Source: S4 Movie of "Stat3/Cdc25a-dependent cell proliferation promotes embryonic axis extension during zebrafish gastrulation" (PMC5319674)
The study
The authors make zebrafish stat3 mutants, including embryos lacking both the maternal and the zygotic supply of Stat3, and examine cell division, cell shape and tissue movements in early embryos.

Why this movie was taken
It is the wild-type reference for measuring cell cycles before the mid-blastula transition (MBT), when embryos rely on maternally deposited proteins and RNAs. One living wild-type embryo is seen from the animal pole, in a single greyscale panel. It was injected soon after fertilization with RNA for H2B-RFP, a red fluorescent histone that labels nuclei and chromosomes throughout the embryo. Each frame is a projection of a spinning-disk confocal stack covering 200 µm (10x objective, 28.5°C); level and contrast were adjusted. The movie covers cleavage cycles 5 to 9. Stacks were taken every 1–2 min in these experiments; the exact interval here is not given. No clock or scale bar is visible in the frames checked. The tilted square is the imaged field on a black canvas.

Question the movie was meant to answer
When do the cells of a normal embryo divide during these early cycles, how long does each cycle last, and how are divisions timed across the embryo?

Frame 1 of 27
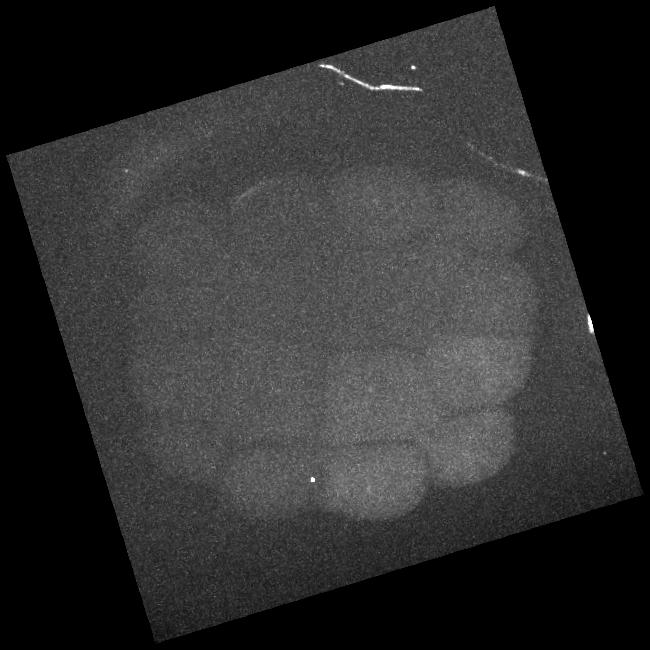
The blastodisc of this wild-type zebrafish embryo is in early cleavage, seen from the animal pole as a mound of large blastomeres. In zebrafish generally, cleavage divides the cytoplasm sitting on the yolk without growth. Maternal proteins and RNAs drive rapid cycles of about 15 minutes that alternate DNA replication and mitosis with almost no gap phases. Near-synchrony is thought to come from a shared cytoplasmic oscillator of cyclin–Cdk1 activity, and it breaks down around the MBT, near cycle 10. By following H2B-RFP from compact interphase nuclei to condensed, separating chromosomes, the movie should time each division and show whether it sweeps across the embryo, giving the normal reference for embryos lacking Stat3.

Here the blastomeres bulge at the margin with furrows between them, and their few, large outlines fit cycle 5, about 16 cells, though not all borders can be followed. H2B-RFP is still faint and spread through the cytoplasm, with no clear nuclei or chromosomes, so cell-cycle phase cannot yet be read. Probably little of the injected RNA has been translated so far. Blastomeres on one side are brighter, which may reflect uneven RNA inheritance or their depth in the stack, and need not mean a different cycle state.

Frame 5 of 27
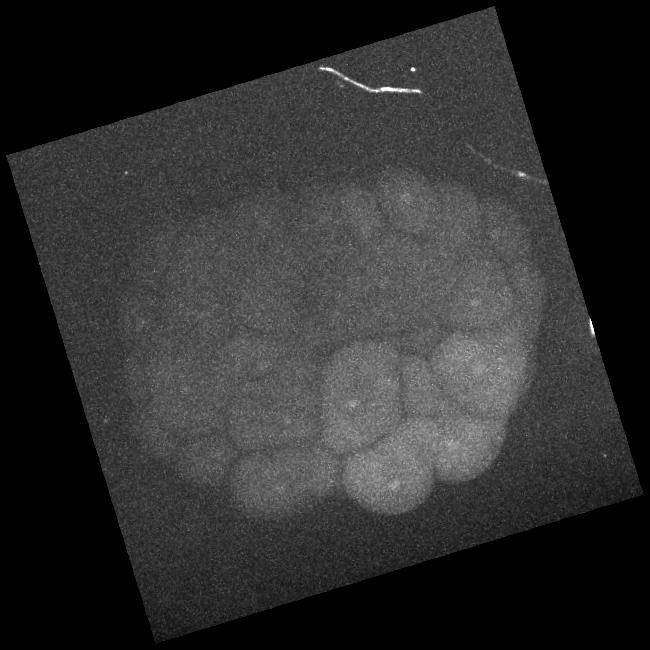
The blastomeres have completed a round of cytokinesis, probably taking the embryo from about 16 to 32 cells and into cycle 6. New furrows appear between frames 2 and 3, replacing broad outlines with smaller, rounder cells, most clearly along the margin. Several margins divide within this one sampling step, so the cleavage is nearly synchronous; a fast wave could be missed. Furrowing probably follows chromosome separation, when falling Cdk1 activity allows the spindle and astral microtubules to position the contractile machinery, but no spindle or anaphase figure is visible here.

After cleavage, H2B-RFP gathers into small spots, first detectable at frame 4 and still readable in only a handful of the roughly 32 cells at frame 5, one per cell. These are probably daughter nuclei importing newly made histone onto chromatin, though the signal is too weak to exclude condensed chromosomes. Most stand out where cytoplasmic H2B-RFP is already strong, so earlier visibility need not mean an earlier cycle phase.

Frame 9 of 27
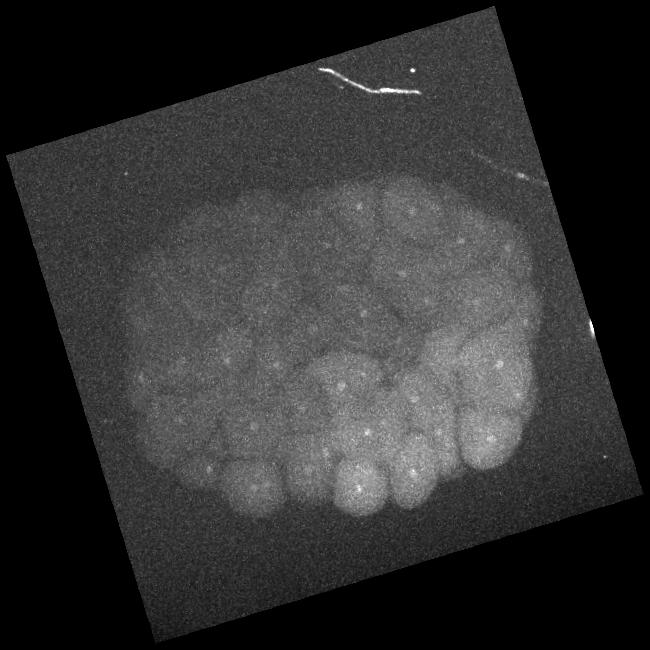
The blastomeres go through a full mitosis and cleave again, probably from about 32 to 64 cells and into cycle 7. The diffuse nuclei of frame 5 condense into compact, bright H2B-RFP spots by frame 6. By frame 7 several cells hold closely paired spots, probably anaphase or telophase chromosome sets separating as APC/C destroys cyclin B and Cdk1 activity falls. Furrows then appear by frame 8: one large marginal blastomere becomes two rounded cells, each keeping one spot. This supports the earlier reading of the frame 5 spots as interphase nuclei.

By frame 9 many spots are broader and softer, as expected if nuclei are re-forming and chromatin is decondensing, probably with DNA replication under way. More cells now show them, helped by accumulating H2B-RFP. Cleavage recurs about five frames after the last one. Cells with readable chromatin divide nearly together, but the dim side is too faint to exclude a short lag.

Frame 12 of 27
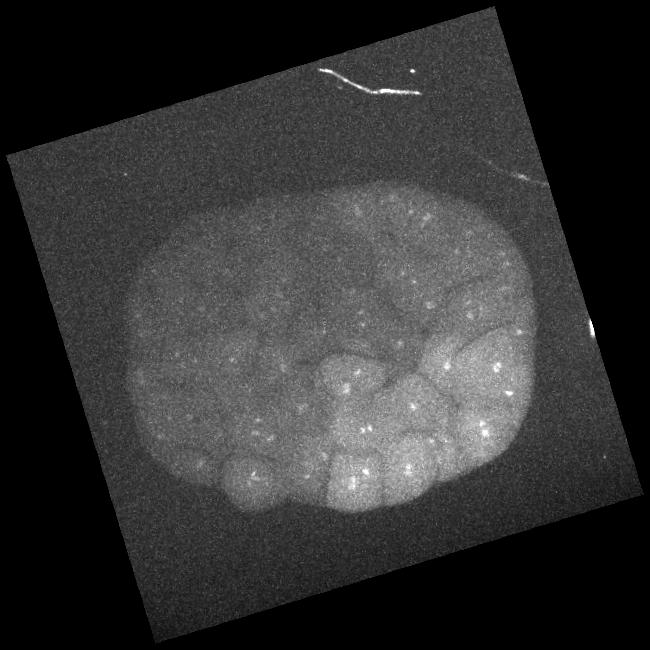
The blastomeres run through interphase and enter the mitosis ending cycle 7, so by frame 12 the embryo is probably dividing its chromosomes on the way from 64 to 128 cells. Nuclei are broad and soft at frame 10, fitting interphase. At frame 11 H2B-RFP is compacted into bright dots and short bars, probably metaphase plates seen edge-on. By frame 12 many have become closely spaced pairs, likely anaphase or telophase sets. New furrows are not yet clear.

The marginal cells also lose their rounded bulge and press into a smooth outline. High Cdk1 activity, which restrains Rho-driven cortical contraction in other eggs, may be relaxing their surfaces.

Paired sets recur about five frames after those at frame 7, a similar cycle length. The dim side now shows condensed chromatin at frame 11 too, so any lag is short. At frame 12 a few bright marginal cells keep one compact spot; they may trail slightly, or hide a pair aligned with the viewing axis.

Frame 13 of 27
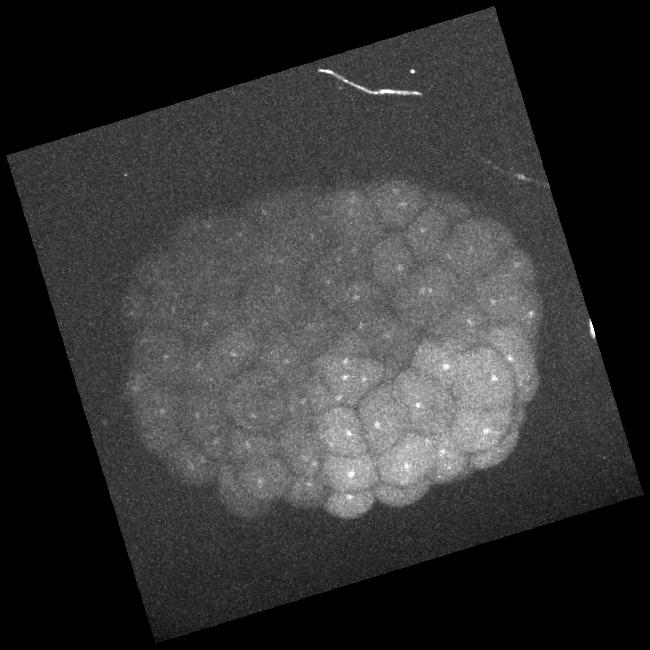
The blastomeres finish the division begun at frame 12, cleaving probably from about 64 to 128 cells and entering cycle 8. In one bright cell, the closely spaced chromosome pair of frame 12 is now two H2B-RFP spots well apart, with a furrow between them, and a marginal cell below it has likewise become two, each with one spot. The furrows cross the line of separation, as expected if the anaphase spindle positions the contractile ring. Spots are still compact, so nuclei have probably only begun to re-form.

The smooth margin turns lobed again as cells round up, consistent with cortical tension returning as Cdk1 activity falls. Crescent-shaped cells tucked under marginal neighbours probably lie deeper in the projected stack.

Furrowing recurs five frames after frame 8, so the cycle is not measurably slowing. Rounded cells appear on the dim side too, and the possible stragglers of frame 12 show no clear delay, so any lag is probably about one frame or less.

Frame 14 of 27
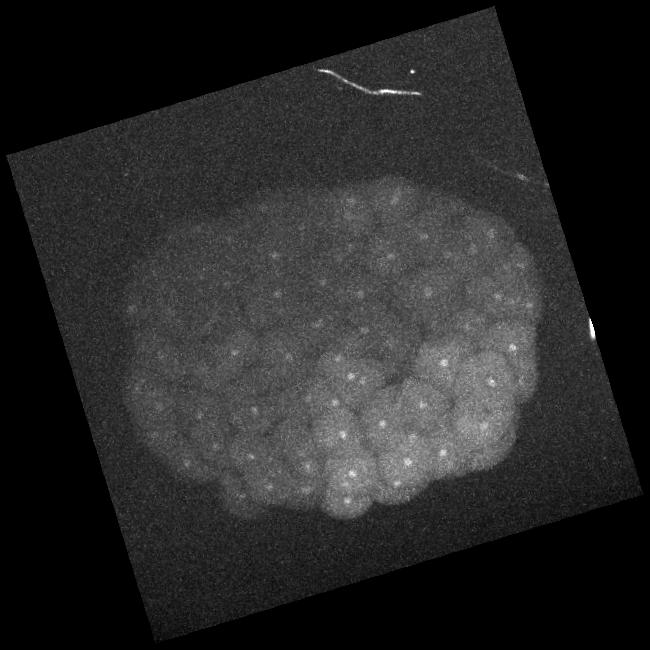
The blastomeres have left mitosis and are probably in the short interphase of cycle 8, rebuilding nuclei and likely already copying DNA. The compact H2B-RFP spots of frame 13 are now mostly rounder and slightly larger, generally one per readable cell, with no clear new separating sets. In zebrafish cleavage, decondensing chromosomes first form small separate nuclei, karyomeres, which then fuse; these frames cannot resolve that step. Similar single spots now show in the dim central region, probably as nuclei import histone, supporting a shared phase across the embryo. The whole field, background included, is about a quarter dimmer than at frame 13, so that drop is not a loss of H2B-RFP.

The daughter cells have only just begun to lose their rounded shape. The margin is still clearly lobed, only about a tenth less so than at frame 13 and far from the smooth outline of frame 12, and the furrows are about as deep. Falling cortical tension and growing cell–cell adhesion after cytokinesis could start this settling, but one frame of slight change does not weigh against high Cdk1 activity as the cause of the mitotic smoothing at frame 12.

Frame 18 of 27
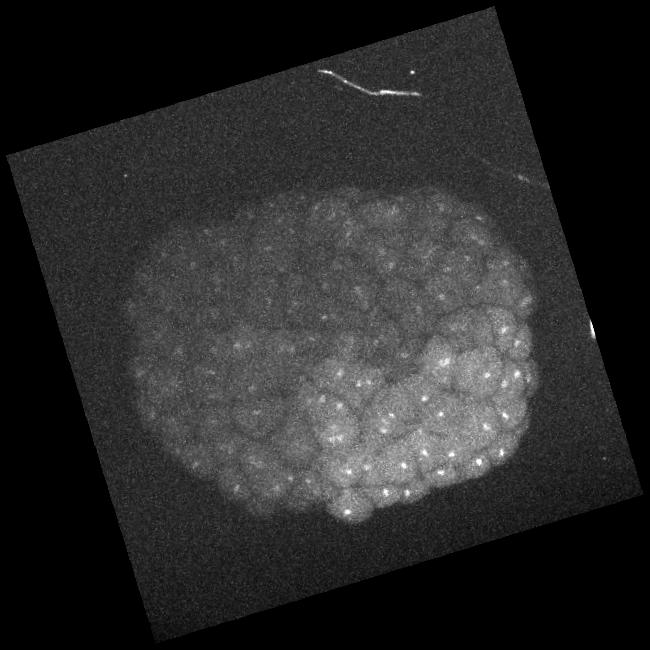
The blastomeres complete cycle 8, probably cleaving from about 128 to 256 cells and entering cycle 9. Nuclei are broad and soft at frame 15, and H2B-RFP chromatin is condensed at frame 16. By frame 17 many dim cells hold separating pairs, and by frame 18 furrows cut the bright sector into smaller cells. Pairs and furrows again recur after five frames, so no slowing toward the MBT is measurable.

A short lag now looks real. At frame 17 most bright cells keep one compact spot, and at frame 18 some still hold close pairs while dim-side chromatin is already softer. This revives the stragglers I discounted at frame 13. Dim marginal cells separate early too, so a simple centre-to-margin wave fits poorly; larger cell size or a heavier H2B-RFP load may delay the bright cells, or they may lie late in a travelling gradient of phase, as mapped in other zebrafish embryos in cycles 8 and 9 [PMC13680386].

The margin flattens gradually through frames 14–15, is smoothest at frames 16–17 during mitosis, and is lobed again at frame 18. The same mitotic low came at frames 7 and 12, which supports Cdk1-dependent cortical relaxation as a contributor; in starfish oocytes Cdk1 does hold back RhoA-driven contraction [PMC5636809].

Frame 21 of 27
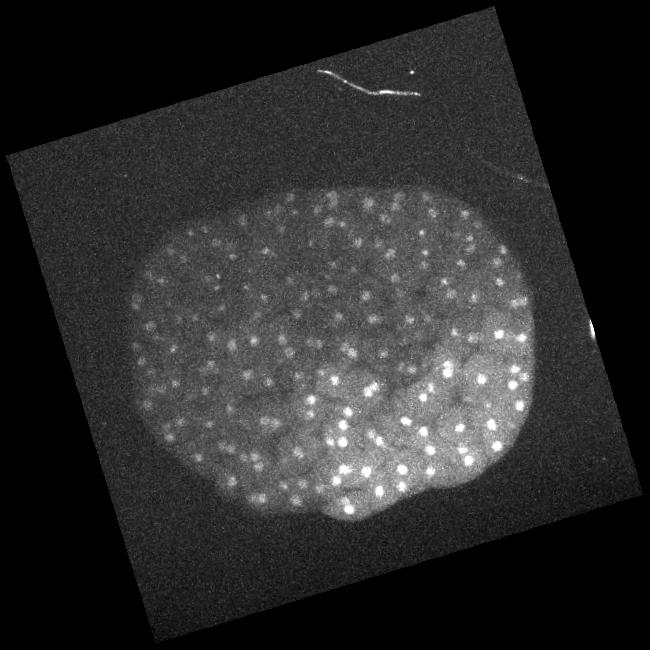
The blastomeres are in the interphase of cycle 9, probably about 256 cells, rebuilding nuclei and likely copying DNA. The compact H2B-RFP spots of frame 18 swell through frames 19 and 20 into round, bright nuclei, including those of the late-dividing bright cells, as chromatin decondenses and histone is imported. Nuclei are now readable across most of the dim side too. A few touching nuclei probably overlap in depth and need not be dividing.

Chromatin was condensed at frames 6, 11 and 16, so a five-frame cycle predicts condensation now. Most nuclei are still broad; roughly a fifth of those readable on the dim side are already small and compact. They cluster, mostly on the dim side farthest from the bright sector, so this region is probably entering mitosis first. This may be the first slight lengthening before the MBT, though by no more than a fraction of a frame so far.

The margin has flattened steadily since frame 18 while most nuclei were in interphase, leaving one bulging cell, but it is not yet as smooth as at frames 16–17. Adhesion and falling tension therefore probably begin the flattening, and mitotic relaxation may complete it.

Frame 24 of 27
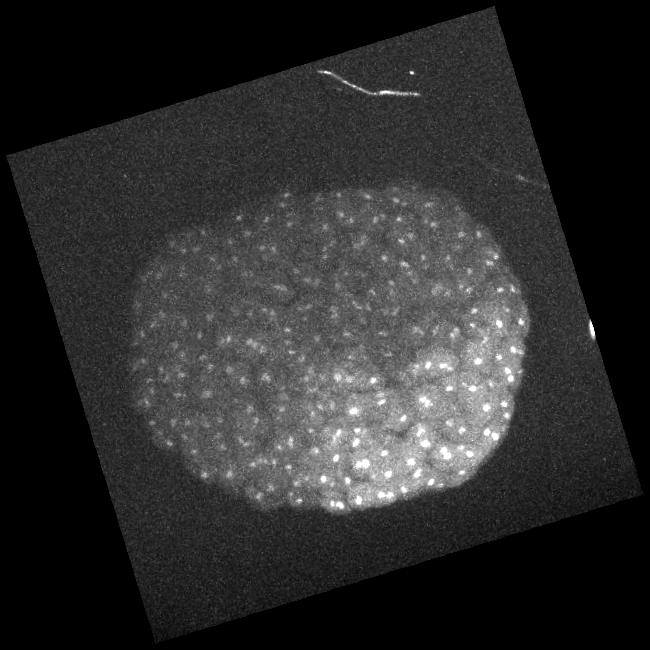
The blastomeres go through the mitosis ending cycle 9, probably from about 256 to 512 cells, bringing the embryo to the threshold of the MBT. The broad nuclei of frame 21 condense by frame 22, while the margin reaches its smoothest. By frame 23 they have split into many pairs, and the margin is notched and lobed as cleavage begins. By frame 24 smaller, more numerous H2B-RFP spots sit in smaller cells, and the margin is already flattening again.

Whether the cycle has lengthened depends on the event used. Widespread condensation and pairing recur after six frames rather than five, but the smooth margin and the new lobes return after five, as before. The cycle is therefore probably between five and six frames, a change of less than one sampling step. In frog embryos, Chk1 activation and loss of a limiting replication factor slow cycles at the MBT [PMC5505860]; an early trace of that is possible here.

At frame 22 dim-side chromatin forms short bars, probably metaphase plates, while bright cells mostly hold rounder masses. This supports the bright sector's lag, though most bright nuclei saturate the image, which blurs plates and inflates their size. The lag remains about one frame or less.

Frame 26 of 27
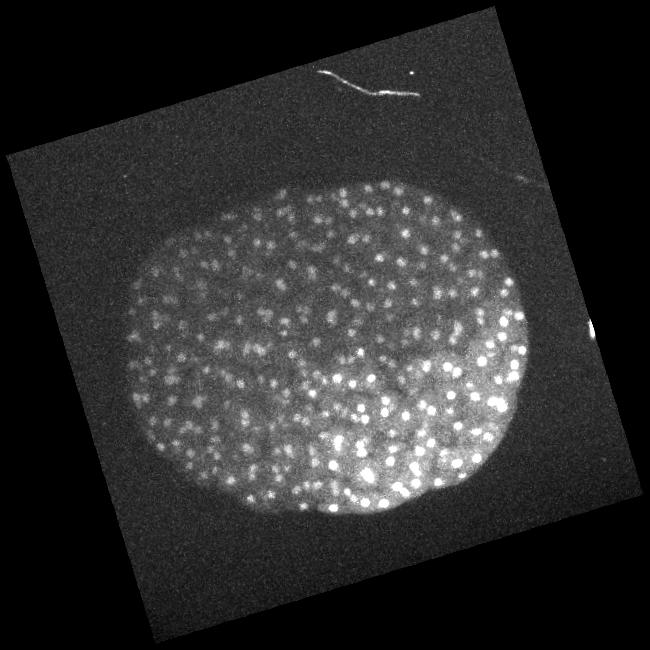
The blastomeres have left mitosis and rebuilt their nuclei, so the embryo, probably now about 512 cells, is in the interphase of cycle 10, around when the MBT begins in zebrafish. The small, compact H2B-RFP spots of frame 24 round up by frame 25 and are broader and brighter by frame 26, on the dim side as well as in the bright sector. Chromatin is probably decondensing and replicating while nuclei import the maternal histone pool and H2B-RFP. Close pairs persist without visibly separating further, so they are probably recent sisters or nuclei overlapping in depth.

The margin, most lobed at frame 23, had largely flattened by frame 24 and smooths only slightly more by frame 26. Most of this flattening follows directly on cleavage, with nuclei small or re-forming, which favours adhesion and falling tension over mitotic Cdk1 for this phase.

Almost all readable nuclei share this phase, about nine in ten being broad, but interphase nuclei cannot resolve a lag of one frame or less. Nor can cycle 10 be timed yet: after condensation at frame 22, a five-frame cycle would condense at frame 27, a longer one later. H2B-RFP says nothing directly about zygotic transcription.

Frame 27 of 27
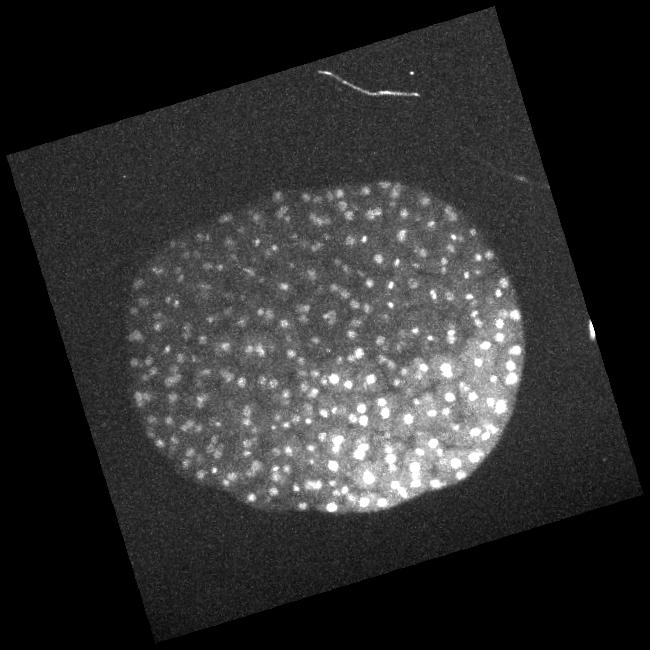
The embryo is starting to enter the mitosis that ends cycle 10, but only some cells have reached it. In roughly a third of the readable dim-side cells, from the interior to the margin, the broad nuclei of frame 26 are now compact dots and short bars of H2B-RFP, probably condensing chromosomes or metaphase plates. Most other nuclei, including nearly all in the bright sector, stay broad. No clear new anaphase pairs or furrows appear, and the margin is as smooth as in the mitoses of frames 12, 17 and 22.

The lag hidden at frame 26 is visible again between the bright sector and the rest. Frame 21 held a similarly mixed population, so like compared with like the leading cells return after about six frames, as in cycle 9. The leaders are scattered among broad nuclei throughout the dim region rather than clearly clustered, so no wave direction can be read; neighbours may be losing step, as reported around cycles 10–11 [PMC13680386]. Cell size, Chk1 activity or H2B-RFP load could also set the timing.

The movie ends before the rest condense, so lasting loss of synchrony is unproven. Across cycles 6–9, near-synchronous divisions recurred every five to six frames, giving the normal reference for embryos lacking Stat3.

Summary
The wild-type blastodisc is repeatedly partitioned into smaller blastomeres, as maternal proteins and RNAs drive cycles of DNA replication and mitosis, probably paced by cyclin–Cdk1. No clock is shown, so times are frame numbers. New furrows appear at about frames 3, 8, 13, 18 and 23, probably taking the embryo from about 16 to 512 cells. The four-by-four grid of cells at the start fits 16; later counts follow from the number of cleavages, because dim and deep nuclei are missed (about 54, 84 and 166 readable at frames 11, 16 and 22).

H2B-RFP is too faint at first to show chromosomes. As it accumulates, each cycle becomes readable: chromatin condenses (frames 6, 11, 16, 22), separates into pairs (7, 12, 17, 23), and re-forms nuclei that broaden during interphase. From about cycle 8, cells with heavy H2B-RFP divide slightly late. By frame 27 some dim-side cells have condensed chromatin again while most nuclei stay broad. The marginal cells round up at each cleavage and flatten again, and the margin is smoothest in each mitosis, probably through changing cortical tension and adhesion.

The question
The movie answers partly. Divisions are nearly synchronous, with furrows at about frames 3, 8, 13, 18 and 23. Cycles 6–8 each last about five frames. Cycle 9 lasts five frames by its furrows and six by chromosome condensation and pairing, so any lengthening is less than one sampling step. Cycles 5 and 10 are incomplete. Minutes cannot be read: the known cycle of about 15 minutes would imply roughly 3 minutes per frame, longer than the stated 1–2, so frames may have been skipped or these cycles may be shorter. In the companion movie of an embryo lacking Stat3, separating pairs recur every six frames, but without a known interval for either movie this does not show slower cycles. Frames 17–18 and 22 show a lag of about one frame or less across the embryo, and frames 21 and 27 show mixed phases. A fast wave could pass between frames, and dim early signal hides the first cycles.

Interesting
1. Cells with strong H2B-RFP lag their neighbours (frames 17–18, 22, 27). Extra histone, larger cells or position could delay mitosis. Extra histone is not needed for a lag as such: in the evenly labelled embryo lacking Stat3, many interior cells condense one frame before cells at parts of the margin, and travelling phase gradients are reported in zebrafish cycles 8 and 9 [PMC13680386]. The lag is moderately sure, its cause unknown. Inject one blastomere with varied H2B-RFP doses, or use a cytoplasmic reporter, and time divisions at shorter intervals.

2. The bright sector keeps its place from frame 1 to 27, always 21–24% of the blastodisc's area. The injected RNA was probably inherited unevenly, and the descendants have stayed together with little mixing. Fairly sure of the persistence, less of its origin. Photoconvert one blastomere and follow its lineage, and image the injected RNA directly.

3. The margin becomes lobed at cleavage (frames 8, 13, 18, 23) and smoothest in mitosis (7, 12, 17, 22). In cycles 6 and 7 it stays lobed through interphase and flattens only as chromosomes condense; from cycle 8 flattening starts earlier. High Cdk1 may relax the cortex, as it restrains RhoA in starfish oocytes [PMC5636809], with adhesion and falling tension adding more as cells get smaller. The rhythm is fairly sure, and the embryo lacking Stat3 also flattens in its mitoses; the mechanism is a guess. Compare a membrane marker and a Cdk1 sensor with and without E-cadherin depletion or Rho-kinase inhibition.

